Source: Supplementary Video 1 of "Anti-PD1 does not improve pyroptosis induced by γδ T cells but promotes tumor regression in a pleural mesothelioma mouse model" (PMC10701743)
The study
The authors expand human Vδ2 (gamma-delta) T cells from donor blood with the prodrug PTA plus IL-2, and test their action on human pleural mesothelioma cell lines (MSTO-211H and NCI-H2052, carrying a luciferase/mCherry reporter) in culture and in mice, with or without the anti-PD-1 antibody nivolumab.

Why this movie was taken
To watch mesothelioma cells live during co-culture with Vδ2 T cells. Mesothelioma cells were pre-labelled with Calcein AM (green, live-cell dye); Cytotox Red in the medium marks dead cells (red; reporter mCherry might also contribute). The T cells are not described as labelled. Single panel, Incucyte S3, phase image with green and red overlay. The methods give images every 20-30 min; the printed clock runs from 0 h to 4 h. Scale bar 300 µm. Which line, the T cell to target ratio and whether nivolumab was used are not stated for this file. The first and last frames may not show the same cells.

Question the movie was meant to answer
How do the appearance and viability of mesothelioma cells compare over time in co-culture with Vδ2 T cells?

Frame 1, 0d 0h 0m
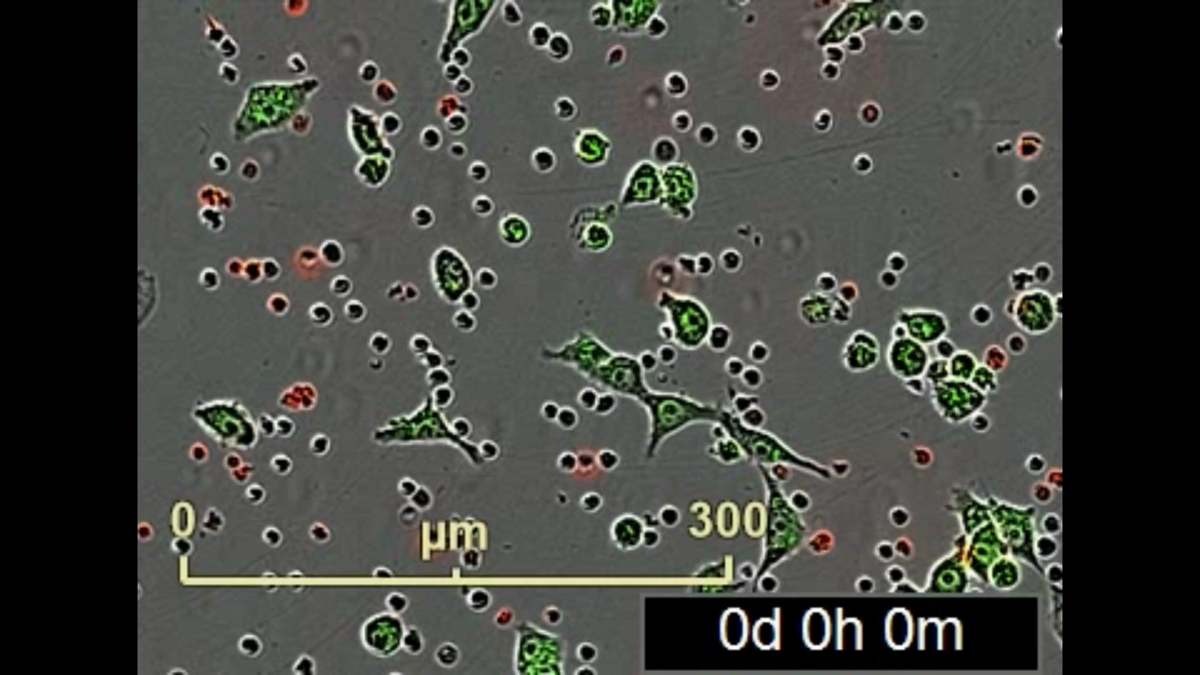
Vδ2 T cells hunt stressed and transformed cells: in other work their γδ receptor responds to phosphoantigen-bound butyrophilins (BTN3A1 with BTN2A1) on the target, NKG2D adds a stress signal, and perforin and granzymes deliver the kill. PTA expanded these T cells by making cells accumulate phosphoantigen; whether the tumour cells here present enough to be recognised without it is not shown. The movie asks whether contact with the T cells changes mesothelioma cell shape and breaches their membranes.

At the start, nearly all the mesothelioma cells are alive, since they hold Calcein, which needs active esterases and an intact membrane. Many are adherent, spread into spindles or polygons with long processes, some linked in chains. Others are already round or clustered, perhaps incompletely attached, dividing or stressed, so rounding alone will not prove attack.

The unlabelled round cells, about 10 µm across, are presumably the Vδ2 T cells. They outnumber the tumour cells, and several already touch them, but most are round and scattered, without obvious polarisation. Cytotox Red marks mainly T-cell-sized bodies, probably T cells that died during handling, plus debris. This sets a background of death against which new tumour-cell staining must be judged.

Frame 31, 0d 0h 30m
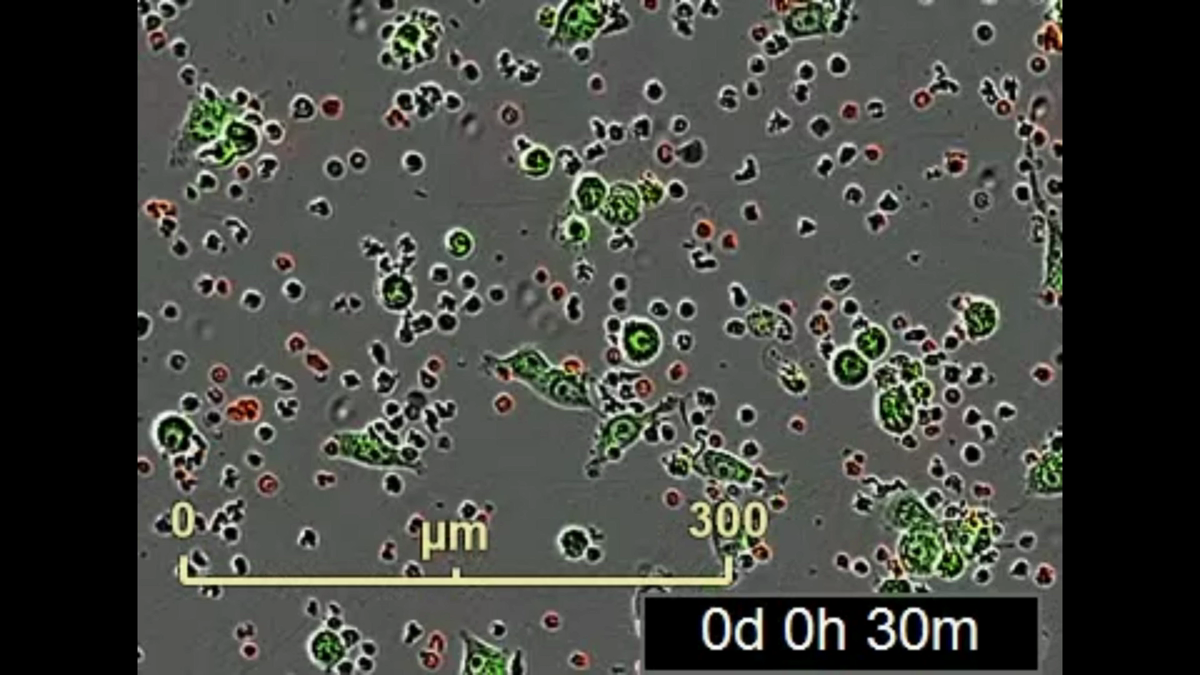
The Vδ2 T cells have switched from mostly round to polarised, probably motile, and target-engaged: many are now elongated or angular, and they crowd against the mesothelioma cells. One formerly elongated tumour cell is ringed by them. About twice as many T cells are in view, probably because others settled from suspension.

Several tumour cells have rounded up within 30 minutes. The teardrop and oval cells are now spheres, and in the spindle chain processes have shortened, leaving the last visible cell a compact oval with a thin tail. Most still hold Calcein, so shape loss precedes gross membrane failure. Actin and adhesion collapse after perforin and granzyme delivery would fit, but the movie shows neither, and stress or weak attachment could contribute.

A few cells are further along. A small Calcein-positive body beside the round pair, probably a small tumour cell, is now ragged and granular with Cytotox Red mixed into fading Calcein, the earliest sign of membrane failure. In the lower clump one cell looks swollen and pale at its edge, suggesting osmotic ballooning, and Cytotox Red overlaps Calcein beside it. An isolated round cell has dimmed without clear Cytotox Red, so its death is unproven.

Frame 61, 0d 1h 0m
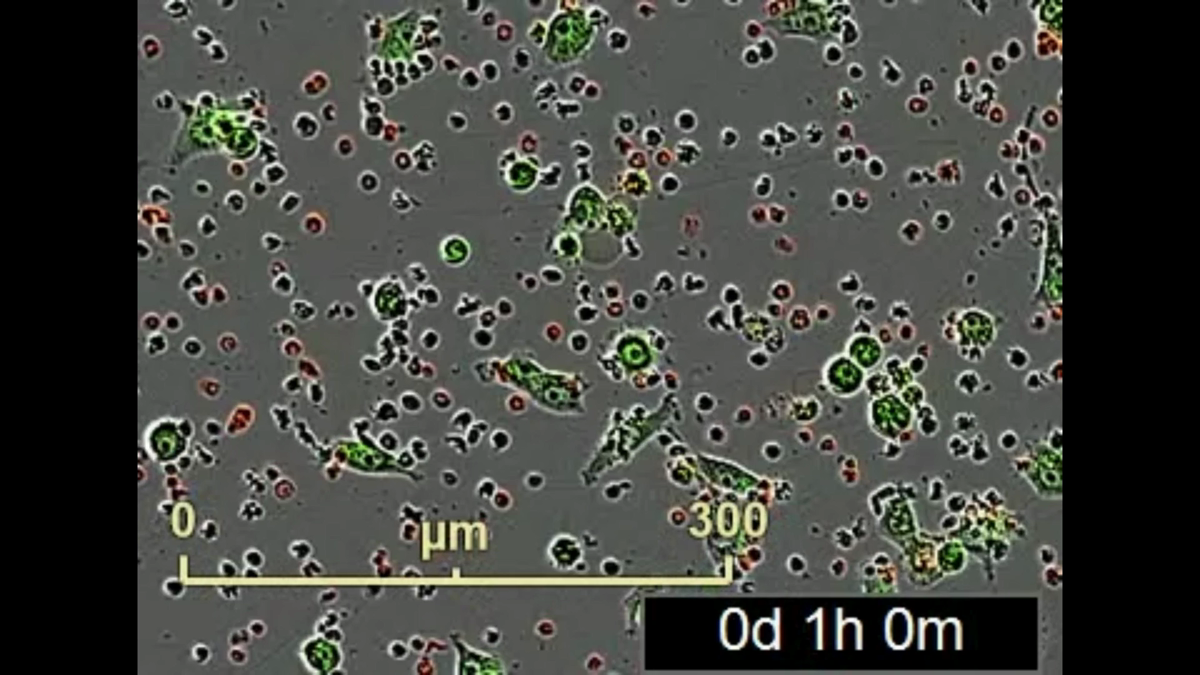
The first convincing death of a large tumour cell now appears, and it looks lytic. In the lower clump, the swollen mesothelioma cell has collapsed into a granular remnant inside a pale outline, losing much of its Calcein and gaining Cytotox Red, which supports the earlier reading of ballooning through a leaky membrane. In the upper cluster, a clear, Calcein-free bubble about 25 µm wide has swollen beside a cell that is now smaller and granular. A fainter empty outline lies between the small Cytotox Red-positive body and the round pair, probably membrane shed by that body. Water entry lifting membrane off the cortex would fit, as perforin damage can cause in other systems, though no pore or granule release is visible.

Killing is uneven: the bright cell touching the collapsed one and the nearby round pair keep Calcein, so contact or rounding alone does not predict death. A rounded cell ringed by Vδ2 T cells near the top has become angular and spread again, weakening rounding as a sign of attack. One central spindle has dimmed without clear Cytotox Red; T cells now lie over it, so dye leakage cannot be told from cover, flattening or focus.

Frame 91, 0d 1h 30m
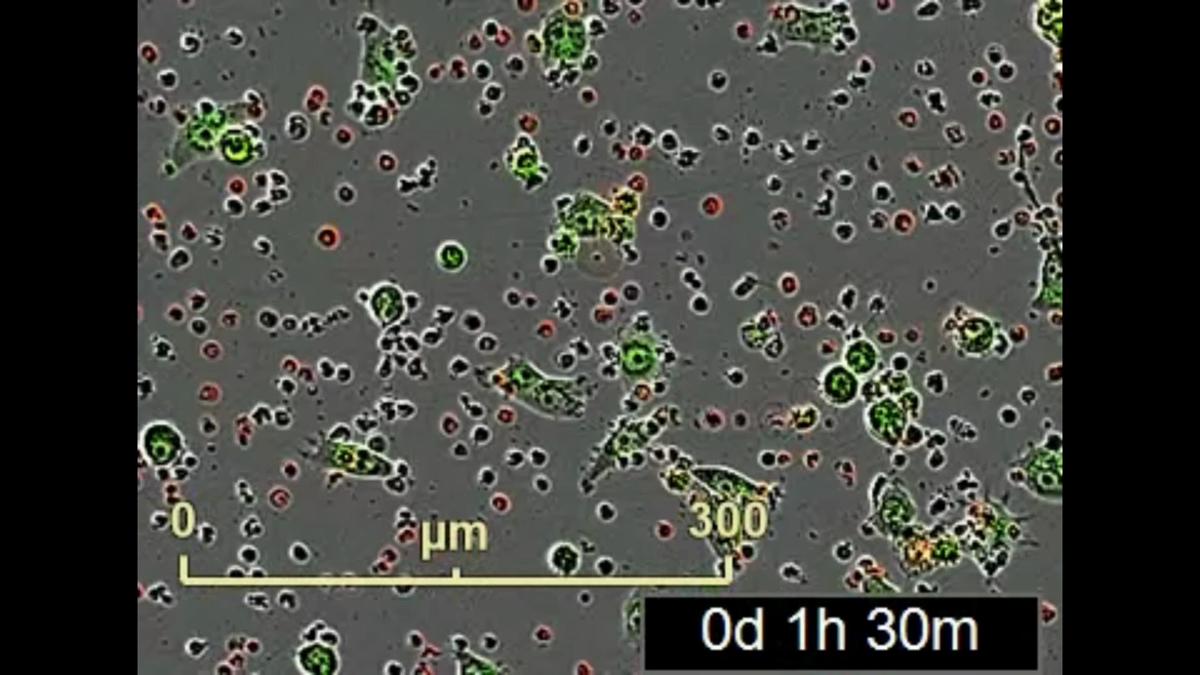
Killing is spreading slowly and cell by cell, with damage building up in mesothelioma cells that already had Vδ2 T cells on them. In the lower clump, the collapsed cell has condensed into a compact remnant with strong Cytotox Red, as expected once dye enters through a failed membrane and binds DNA. Its neighbour, smooth and round at 1 h, is now irregular and granular but still holds Calcein, so its membrane is intact and its outline alone cannot tell its fate. In the upper cluster, the clear bubble is still present and slightly larger, so water is probably still entering it. The cell bristling with fine projections, probably retraction fibres, also has Cytotox Red among its attached T cells.

Near the upper centre, a round tumour cell has shrunk into a small, angular, Calcein-bright body with T cells attached. Shrinkage with dye retained fits early apoptosis better than ballooning, so the deaths may not all be lytic, though no caspase marker is present. The central round cell has lost its sharp rim, through either respreading or swelling. The round pair stays intact, so susceptibility or effective T-cell engagement still varies.

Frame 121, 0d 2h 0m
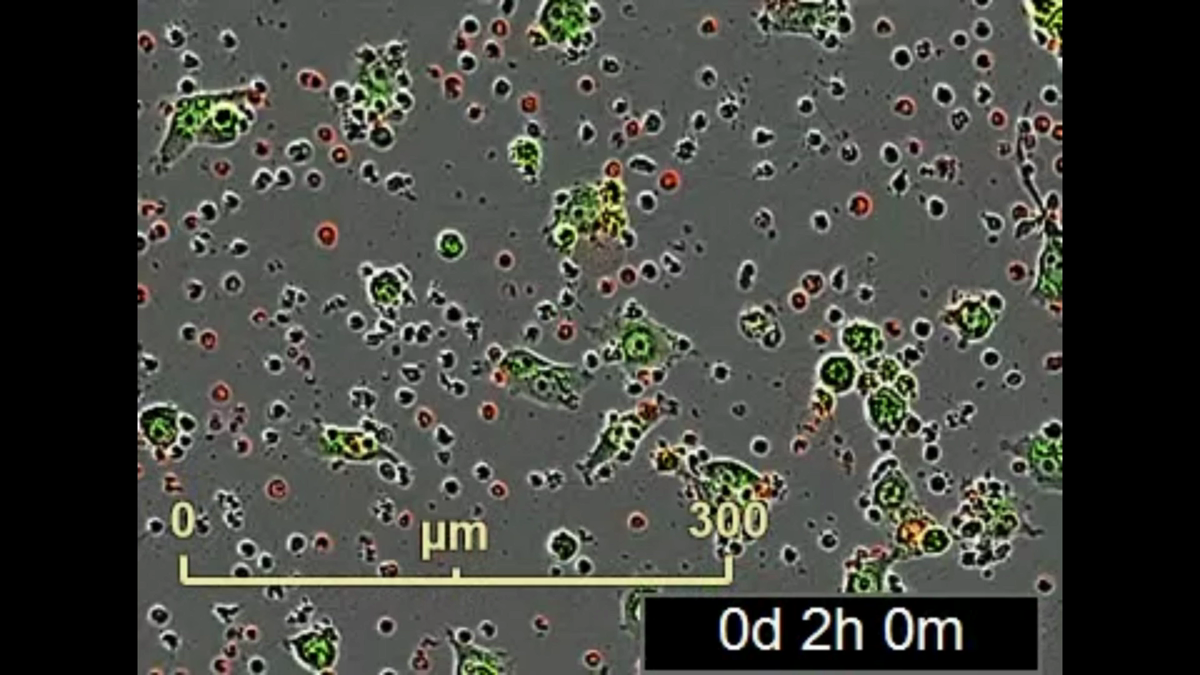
Vδ2 T cells are now in contact with more mesothelioma cells that have lost their smooth outlines, but few of these cells have yet lost membrane integrity. Three rounded cells, including the upper member of the spared pair, have become lobed or granular with T cells touching them, yet keep Calcein. Cortical damage or blebbing before leakage would fit, as would the start of spreading. The bristling cell and one near the upper left are now densely ringed, and several T cells sit on the dimmed central spindle, suggesting continued recruitment or retention at engaged targets.

In the upper cluster, the clear bubble has faded while Cytotox Red has strengthened in the adjoining granular material, consistent with a ruptured bleb and progressing death. The small Cytotox Red-positive body now lies against the lower member of the round pair, which itself stays smooth and Calcein-positive.

Not every change is damage. The central cell is now spread and angular, favouring respreading over swelling. The collapsed cell's neighbour is smooth and round again with Calcein retained. A small, isolated round cell to the upper left of the central cell, untouched by T cells, also stays Calcein-positive.

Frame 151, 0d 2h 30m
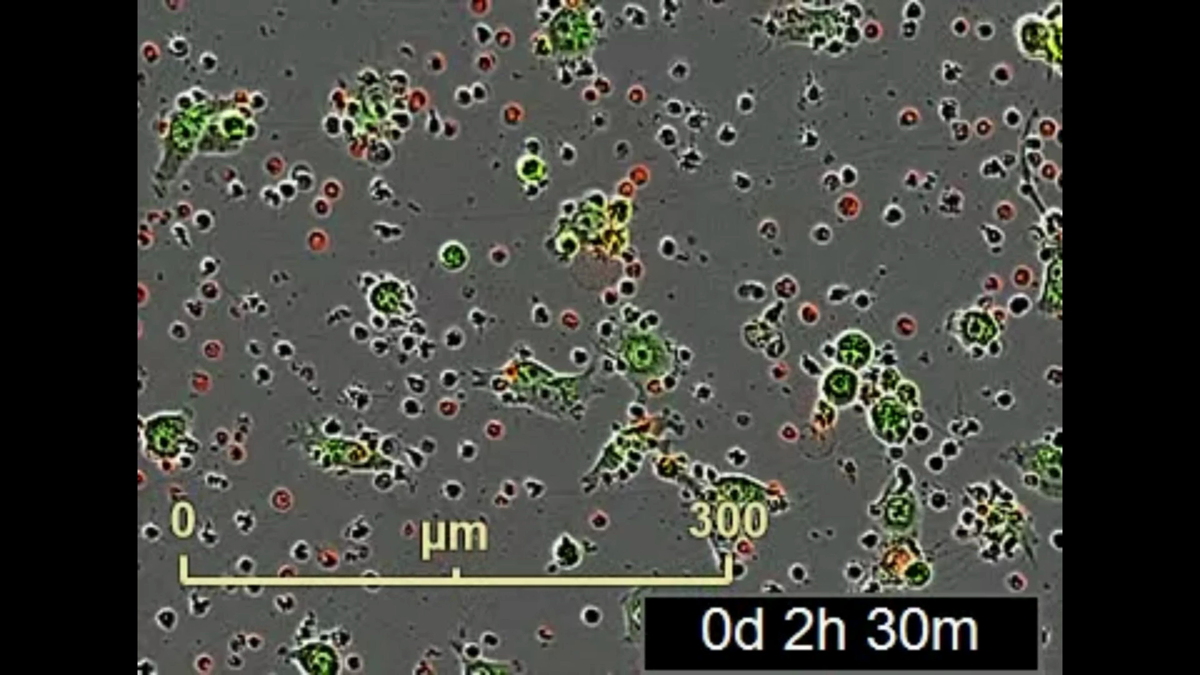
Several mesothelioma cells are riding out the Vδ2 T cells' attack, while more heavily covered ones deteriorate. The upper member of the round pair, lobed at 2 h, is a smooth Calcein-bright sphere again, and the shrunken upper-central cell has also regained a round edge. Outline roughness here is therefore reversible. Recovery after sublethal, perforin-dependent hits is known in other targets, with a damage half-life near one hour (PMC8410835); ordinary blebbing or changing T-cell contact would also fit.

Beneath the pair, a thin, nearly empty membrane outline is now clear next to Cytotox Red-positive granules, probably a swollen bleb or ghost. The granules are the small body that was ragged and Cytotox Red-positive from 30 min, which already had a faint outline beside it at 1 h, so this is a late stage of an early death. A similar pale disc remains below the upper cluster.

T cells still crowd the bristling cell and the upper-left rosette. The bristling cell's Calcein is now patchy among them, suggesting fragmentation or leakage, though overlying T cells partly hide it. The collapsed cell's neighbour stays intact beside its corpse.

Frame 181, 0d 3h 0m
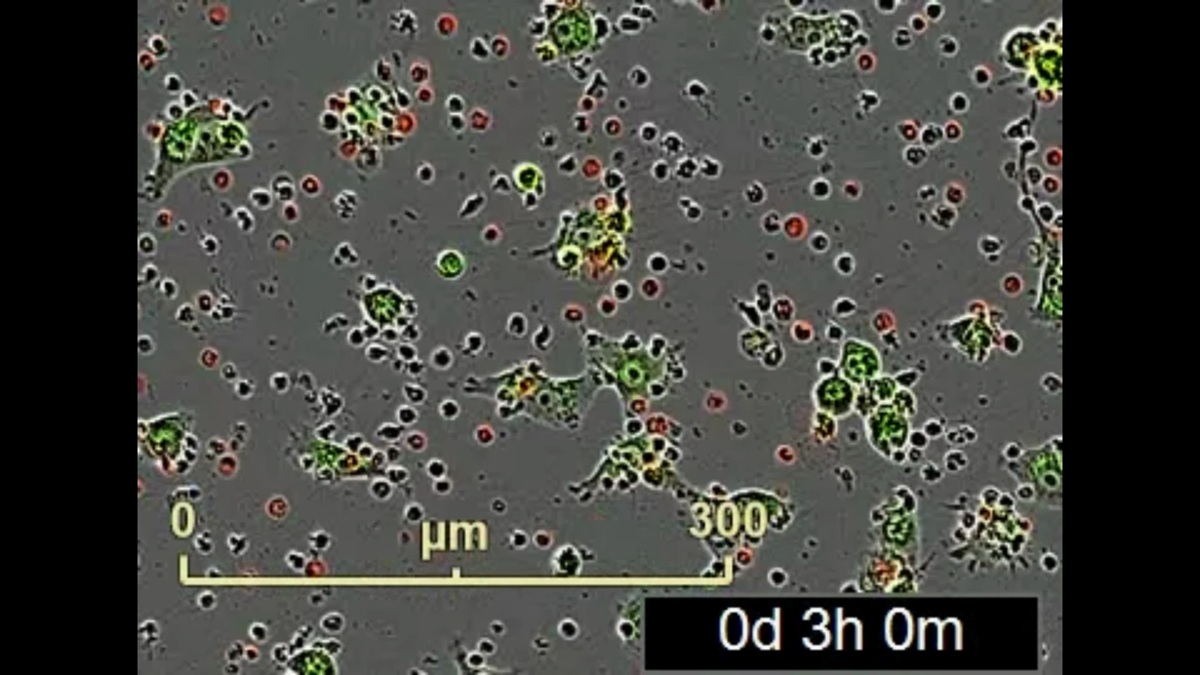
Surviving mesothelioma cells are spreading even with Vδ2 T cells attached, while killing adds little over this half hour: no large Calcein-positive cell clearly turns Cytotox Red. The central cell and the neighbouring spindle have extended toward each other and now appear joined across curved free edges, and the upper-left pair shows a broader, smooth concave margin. Such taut edges suggest adhesion sites anchoring contractile actin, so these cells probably still have working cytoskeletons.

The upper member of the round pair has become pear-shaped and its lower-right neighbour tapered, both with Calcein retained. Smooth contours favour attachment or spreading over blebbing, though pulling by attached T cells is possible. A formerly round cell at the right is now angular and rough among T cells; its fate is unclear. The collapsed cell's neighbour still holds Calcein in the part not hidden by the clock panel.

The pale disc below the upper cluster has nearly vanished, leaving compact Cytotox Red-positive debris, consistent with a ruptured membrane dispersing. The empty outlines beside the round pair persist, so membrane remnants clear at different rates. The bristling cell and upper-left rosette remain covered, with patchy Calcein, so T-cell engagement persists without visible completion of killing there.

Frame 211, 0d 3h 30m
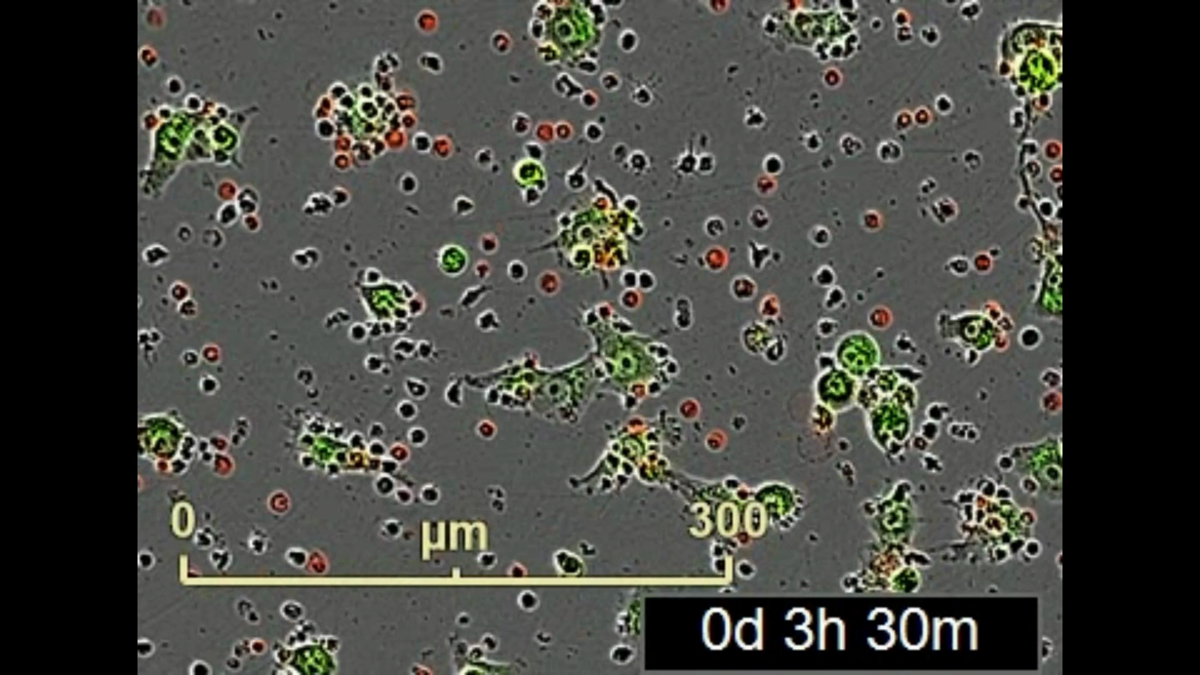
Mesothelioma cells are still moving between spread and rounded states under Vδ2 T-cell contact, mostly without losing membrane integrity. The cell near the end of the lower chain, flattened under a taut arc at 3 h, has pulled into a Calcein-bright sphere fringed by T cells and fine projections. The upper-left pair has lost its broad concave margin. Loss of adhesion with continued actomyosin contraction would explain both, whether attack-induced or spontaneous.

The pear-shaped member of the round pair is a smooth sphere again, about 25 µm across against 20 µm at 30 min, while its partner has changed little. Water entry or partial flattening could enlarge it; Calcein is retained, so it has not lysed. The central pair remains spread and broadly joined, and the angular cell at the right now looks smoother, with Calcein retained. The collapsed cell's neighbour is fully in view, round and Calcein-bright after hours beside a corpse.

Cytotox Red is more prominent within the T-cell-covered bristling cell and around the upper-left rosette. Tumour-cell leakage is possible in the former, but dying T cells could contribute to both. The empty outlines beside the round pair persist.

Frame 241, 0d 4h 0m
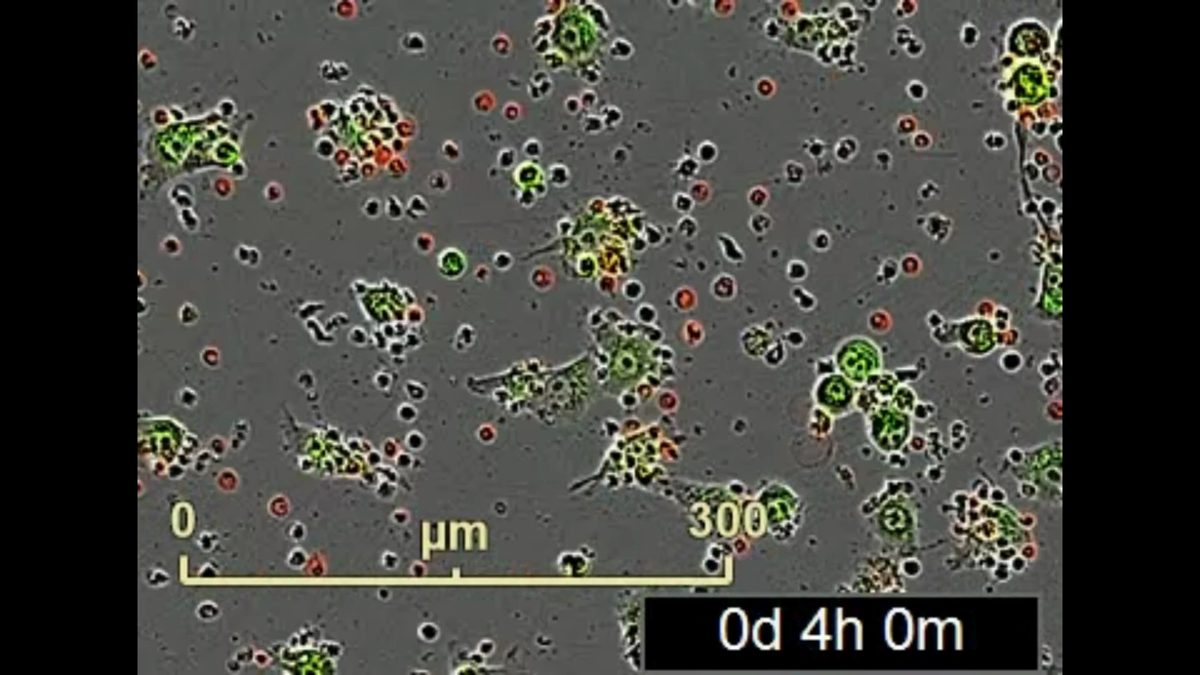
Vδ2 T-cell engagement is widespread by now, but this last half hour brings no unambiguous new tumour-cell lysis. In the lower clump, the smooth, Calcein-bright neighbour of the collapsed cell is no longer in view. Its place is empty, with a T cell just above it and no ghost or Cytotox Red-positive remnant. The collapsed corpse itself has shifted and lost much of its Cytotox Red, so the clump has probably loosened. The neighbour may have lysed abruptly, detached or slid behind the adjoining clock panel; the movie cannot say which.

Elsewhere, cells lose shape while keeping Calcein. At the upper right, a flattened cell has pulled into a sphere beside its round neighbour. The central pair stays joined but looks more granular and slightly dimmer, with T cells along its margins, consistent with retraction or early damage.

The round pair keeps its Calcein, though the upper member remains enlarged at about 25 µm, and its lower-right neighbour has lost its taper. Clear membrane failure is confined to a minority of tumour cells; without a tumour-only control, baseline death and rounding cannot be subtracted.

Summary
Vδ2 T cells find mesothelioma cells by migration and contact, then, in other work, recognise phosphoantigen-bound butyrophilins and stress ligands and kill with perforin and granzymes; none of these molecules is visible here. At 0 h most mesothelioma cells hold Calcein, many are spread, and most T cells are round and scattered. By 30 min about twice as many T cells are in view, many elongated and crowding targets; several tumour cells have rounded, and one small Calcein-positive body has turned granular with Cytotox Red. At 1 h a lower-clump cell has collapsed with Cytotox Red, and a clear bubble swells in the upper cluster, consistent with lytic failure. From 2 to 4 h T cells build dense rosettes, while some targets round and respread with Calcein retained. The collapsed cell's smooth neighbour stays Calcein-bright to 3.5 h and is out of view at 4 h, by lysis or displacement. By 4 h engagement is widespread, but clear tumour-cell death is limited.

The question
Partly. In co-culture, mesothelioma cells go from mostly smooth, often spread and Calcein-positive (0 h) to often rounded, granular or T-cell-covered (1-4 h). Viability falls less clearly: the 1 h and 2 h frames show convincing membrane failure in the lower clump and probable failure in the upper cluster, yet many cells, including the round pair, keep Calcein at 4 h. The movie therefore supports contact-associated damage and some killing, not wholesale killing. The same field can be followed throughout, shifted by about 30 µm after 0 h, but only nine images 30 min apart show it. Without a tumour-only control it cannot assign cause or measure specific killing. Cytotox Red in T-cell-sized bodies and possible mCherry also limit counting.

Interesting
1. Vδ2 T cells accumulate on particular targets: the upper-left rosette thickens from 1 to 4 h without clear completion of killing. Single contacts may be too weak, so hits must add up, as cytotoxic T cells do against solid-tumour cells (PMC8410835), or T cells may be trapped on resistant cells. Accumulation is fairly certain, its meaning is not. Track labelled T cells with a calcium or perforation reporter in the targets.

2. Mesothelioma cells change shape under contact without losing Calcein: the central cell rounds, then spreads by 2 h, while the upper member of the round pair enlarges from about 20 to 25 µm between 30 min and 4 h as its partner barely changes. This could reflect membrane repair, slow water entry or ordinary shape cycling. Shape change is moderately certain, its cause speculative. Image ESCRT-III recruitment and cell volume, with tumour-only and perforin-inhibited controls.

3. T-cell-sized, Cytotox Red-positive bodies collect around the upper-left rosette, from about three at 3 h to five at 4 h. T cells may die after engagement, already-dead cells may stick, or tumour fragments may mimic them. Low certainty. Label T cells separately, add a caspase reporter, and use mCherry-free targets.

